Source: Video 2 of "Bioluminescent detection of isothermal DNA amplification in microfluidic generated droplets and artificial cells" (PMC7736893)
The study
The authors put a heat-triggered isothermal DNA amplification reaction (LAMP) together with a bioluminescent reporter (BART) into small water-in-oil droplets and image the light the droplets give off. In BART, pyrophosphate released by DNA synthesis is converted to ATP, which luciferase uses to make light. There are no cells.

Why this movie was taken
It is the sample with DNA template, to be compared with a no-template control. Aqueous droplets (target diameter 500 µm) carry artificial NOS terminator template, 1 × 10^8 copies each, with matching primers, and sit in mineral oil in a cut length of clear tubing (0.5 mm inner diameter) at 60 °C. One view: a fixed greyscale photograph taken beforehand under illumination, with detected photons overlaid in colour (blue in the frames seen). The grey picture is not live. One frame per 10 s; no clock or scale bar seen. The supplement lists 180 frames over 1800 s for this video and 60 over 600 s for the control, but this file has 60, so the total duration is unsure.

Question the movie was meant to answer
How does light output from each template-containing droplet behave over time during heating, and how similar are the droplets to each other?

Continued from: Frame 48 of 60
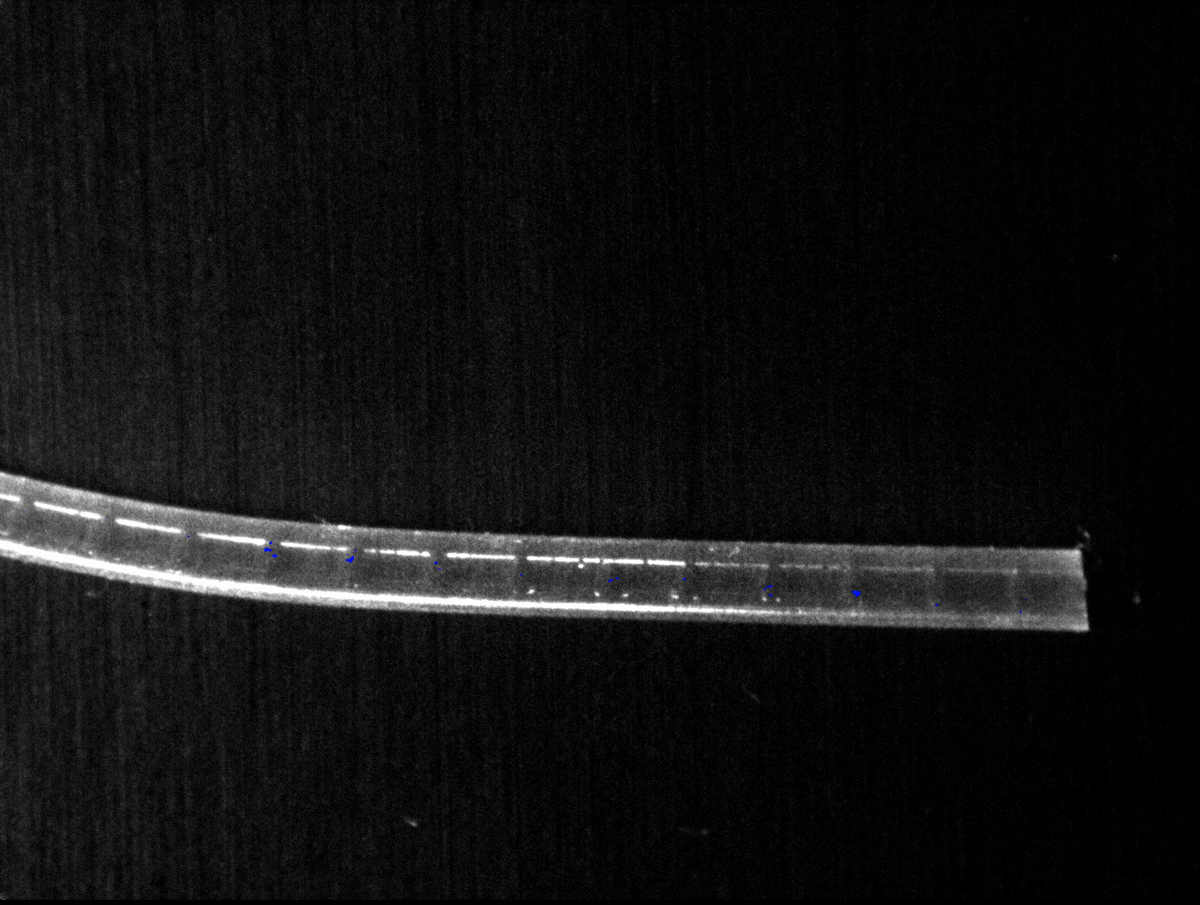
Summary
Each oil-separated droplet is a cell-free reactor in which LAMP copying releases pyrophosphate, ATP sulfurylase makes ATP from it, and luciferase turns the ATP into light. Light rises with pyrophosphate release while adenosine phosphosulfate lasts; afterwards pyrophosphate accumulates and inhibits luciferase (PMC2994769), so dim light does not mean little DNA or no synthesis.

Times assume 10 s per frame. The supplement gives that interval for both tubing videos; its frame counts appear exchanged, since this file has 60 frames and the control 180. All 13 droplets glow weakly at the start and about double by frame 4 (30 s). Output accelerates by frame 7 (60 s), as expected of self-priming amplification, and every centre saturates by frame 13 (120 s). Middle droplets turn over by frame 15 (140 s), and the whole row by frame 16 (150 s). Light collapses over a few frames, probably through pyrophosphate inhibition. It then fades to scattered specks by frame 48 (470 s) and almost to nothing by frame 60 (590 s), when only a few droplets are caught in any frame. There was no sustained second rise or merging.

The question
With its control, the movie largely answers. Every template-containing droplet gives one burst, rising over frames 1–14, falling from frames 15–16 and ending dimmer at frame 31 than at frame 1. In the control, 16 template-free droplets dim slightly, then hold or slowly brighten over 1800 s, two of them more than the rest, without a burst or collapse. The burst and the darkness after it therefore depend on template. The droplets are similar in timing: they rise within about one frame of each other and fall within about two. They are not identical, as frame 16 shows: middle droplets have dimmed most while the cut-end droplet still saturates. Peak heights cannot be compared because the display saturates (frames 12–15), and late differences are mostly lost in photon noise (frames 31–60). Times count from the first frame, which may not be the start of heating.

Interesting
1. The turnover is ordered along the tubing: middle droplets fall first and the cut-end droplet last (frames 15–16). The middle ones also rose slightly later, so their bright phase was shorter, about 70 s against 95 s at the cut end. Neighbours share similar timing, so local temperature or droplet-formation order probably matters more than chance loading. I am confident of the pattern, less of the cause. Thermal mapping, or reversing the tubing on the heater, would separate these.

2. The fall is faster than the rise, and the later glow drops below its starting level and nearly vanishes (frames 1, 16, 31, 60). Since template-free droplets keep glowing for 1800 s, heat loss of luciferase is unlikely to be the main cause. Pyrophosphate inhibition after adenosine phosphosulfate runs out explains both features in bulk BART, where more adenosine phosphosulfate broadens the peak (PMC2994769). I am confident of the shape, fairly confident of the explanation. Raising adenosine phosphosulfate, or adding thermostable pyrophosphatase after the peak, would test it.

3. Light steps up quickly, slows briefly and then accelerates (frames 1–7). The control shows no early step, which favours early extension on abundant template, but warming remains possible if the control was already hot when recording began. Confidence is low to moderate. Polymerase-free droplets, with temperature recorded from the start of heating, would distinguish them.

